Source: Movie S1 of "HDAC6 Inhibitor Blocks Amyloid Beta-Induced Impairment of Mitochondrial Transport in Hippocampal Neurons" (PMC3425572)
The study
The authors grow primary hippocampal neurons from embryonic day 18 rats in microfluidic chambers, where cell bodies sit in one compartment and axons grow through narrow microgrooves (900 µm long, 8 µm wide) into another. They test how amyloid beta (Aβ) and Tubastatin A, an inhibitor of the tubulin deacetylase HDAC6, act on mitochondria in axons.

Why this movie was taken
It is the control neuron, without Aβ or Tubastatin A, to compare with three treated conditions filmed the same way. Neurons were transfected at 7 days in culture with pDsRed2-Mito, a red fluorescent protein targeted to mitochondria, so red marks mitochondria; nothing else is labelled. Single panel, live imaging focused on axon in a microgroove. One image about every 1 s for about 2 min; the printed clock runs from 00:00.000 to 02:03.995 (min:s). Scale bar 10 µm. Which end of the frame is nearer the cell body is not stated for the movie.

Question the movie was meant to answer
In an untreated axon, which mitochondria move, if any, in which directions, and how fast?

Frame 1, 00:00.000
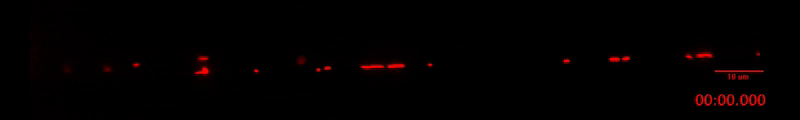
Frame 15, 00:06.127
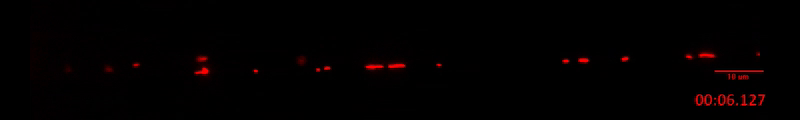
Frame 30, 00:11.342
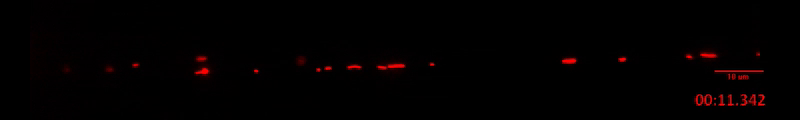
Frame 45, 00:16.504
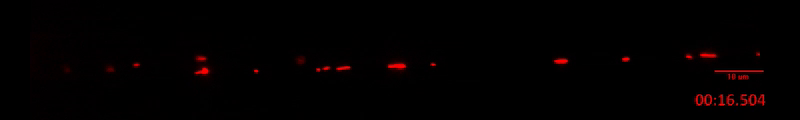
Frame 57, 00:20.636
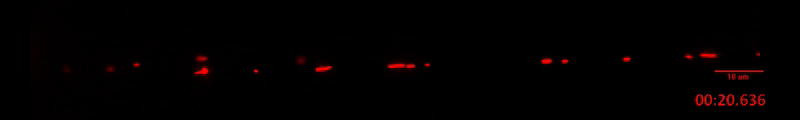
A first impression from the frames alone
Candidate asymmetric fission: slow one-ended elongation, then release of a roughly 1 µm tip. Seen: over about 70 s this mitochondrion's outer end creeps outward and it lengthens slightly, from about 3.2 to 3.6 µm. By 01:09 a notch marks the outer tip. By 01:11 a piece about 1 µm long is free and about 2.3 µm is left. The pieces sum to roughly the length before the split, no visitor was seen to enter this site, and the remnant stays near 2.3 µm to the end. Inference: slow stretching, notching and conserved length fit tip fission at least as well as a hidden neighbour sliding out, which the notes assumed for most separations. The piece moves off at about 0.4 µm/s, away from the runner's direction. A resident hidden end to end from frame 1 remains possible.

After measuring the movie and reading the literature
A mitochondrion loses its tip in an axon
In one event in one untreated axon, a 3 µm mitochondrion crept along as a whole, showed a notch for about 17 seconds, then separated into a 2.1 µm piece that stayed and a 0.8 µm piece that moved off; the film cannot tell true division from the parting of two touching mitochondria.

The test that would decide this, whether the matrix was continuous before the split, cannot be run on this film, and the nearest stand-in failed. In the Aβ movie (S3) a visitor is seen to arrive, dock at a resident and form one object of stable length; my dip measure is 11 grey levels or less in 16 of 18 images while it is docked. It then notches and leaves. A smooth profile, late notch and conserved length therefore do not show fission, though S3 is more saturated and brief fusion there is possible.

The separation itself is real, once, among 17 objects in this untreated axon. A resident about 3.1 µm long is one object for roughly 70 s, then at frame 203 becomes a 2.1 µm remnant and a 0.8-0.9 µm piece. The piece moves off at 0.33 µm/s on average and reaches a dot at the field edge about 20 s later. No visitor is seen to enter.

The first reader's 'slow one-ended elongation' does not hold. Both ends creep the same way in shared steps, 1.4 µm at the inner end and 1.6 µm at the outer, while a neighbour and the edge dot stay put. Net lengthening is at most one pixel.

The notch is real. The dip is 11 or less in 31 of 31 images to t30, in 16 of 20 at t31-50, and in 0 of 16 at t51-66. The proposed refuter, a persistent dip from frame 1, is absent. Parents rebuilt from the two later pieces at the observed length dip by 14-64, which favours one continuous mitochondrion; but one template passes with a 0.2 µm overlap, and S3 passes outright.

Further results against fission or neutral: signal falls about 10% on a nearly saturated display; the 0.3 µm recoil at the break has an equal later without any split; a faint early lateral offset of 0.1 µm exists. I put fission and parting of docked neighbours at about 45% each. Cause and mechanism are untested.

The paper does not score this event: it takes transport from kymographs and length from first frames, and its figures show other sites or other assays. Axonal fission keeping mitochondria near 1 µm, and exchange between stationary and moving ones, are established, and tension-driven end fission is described outside axons. No clean repeat was found in 3 of 3 other movies. Nothing general is new here.

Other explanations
1. Two mitochondria resting end to end, or overlapping by 0.1-0.2 µm, from before frame 1, the tip then leaving: about 45%. For: S3 docked visitor, smooth in 16 of 18 images; a 0.2 µm overlap in one rebuilt template gives length 3.02 µm and dip 5; early 0.1 µm lateral offset (weak). Against: the other templates at the observed length predict a clearer dip, and the S1 tip at x about 213, which later leaves, dips by more than 11 in 40 of 48 images, though the origin of that tip was not seen.
2. One mitochondrion joined by a thin thread and pulled apart by motors: a mechanical form of fission, counted inside the 45%. For: stepwise translation, notch, 0.3 µm recoil. Against: a similar jump without a split; lengthening at most one pixel; left end leads in two steps.
3. Visitor arriving unseen or crossing in another axon: about 5%. Against: no entrant in the kymograph.
4. Artefact (drift, splice, compression): about 5%. Neighbour and dot are steady and the two pieces remain apart. Compression limits the early profile but does not create the split.

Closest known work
Nearest: PMC6258764 (passages read): photoconverted mitochondria in cultured cortical axons; control fission 4.2 per hour, axonal mitochondria held near 1 µm by fission. Same: fission along a cultured CNS axon. Differs: it used a photoconvertible matrix label, which this film lacks. What is left as new: nothing general, only the timing of one unverified event.
PMC4705540 (read): Drosophila larval axons; stationary and moving mitochondria fuse and divide, 27 of 35 events between the two classes, 0.05 events per mitochondrion per minute. Same: stationary parent, moving partner. Differs: size statistics and bleaching validation.
PMC4949221 (passages read): DsRed-Mito in DRG axons; fission scored when one organelle becomes two and stays so for the next frames, which this event would meet; S3 shows that such a criterion can also be met by a docked visitor leaving.
PMC10998583 (passages read): tail-autotomy fission driven by tensile force; a thin tubule protrudes, then disconnects. Differs: no thin tail is seen here, and the passages read do not show axons.

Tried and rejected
One-ended elongation: rejected, both ends move. Stage drift: rejected. Conserved signal or length as proof of fission: rejected, touching objects conserve both. Recoil as proof of linkage: rejected, similar jump at t107-109. Early smooth profile as proof of one matrix: rejected, the S3 docked visitor is equally smooth in 16 of 18 images. Repeats in S2-S4: none clean. First two measuring attempts used the wrong x window.

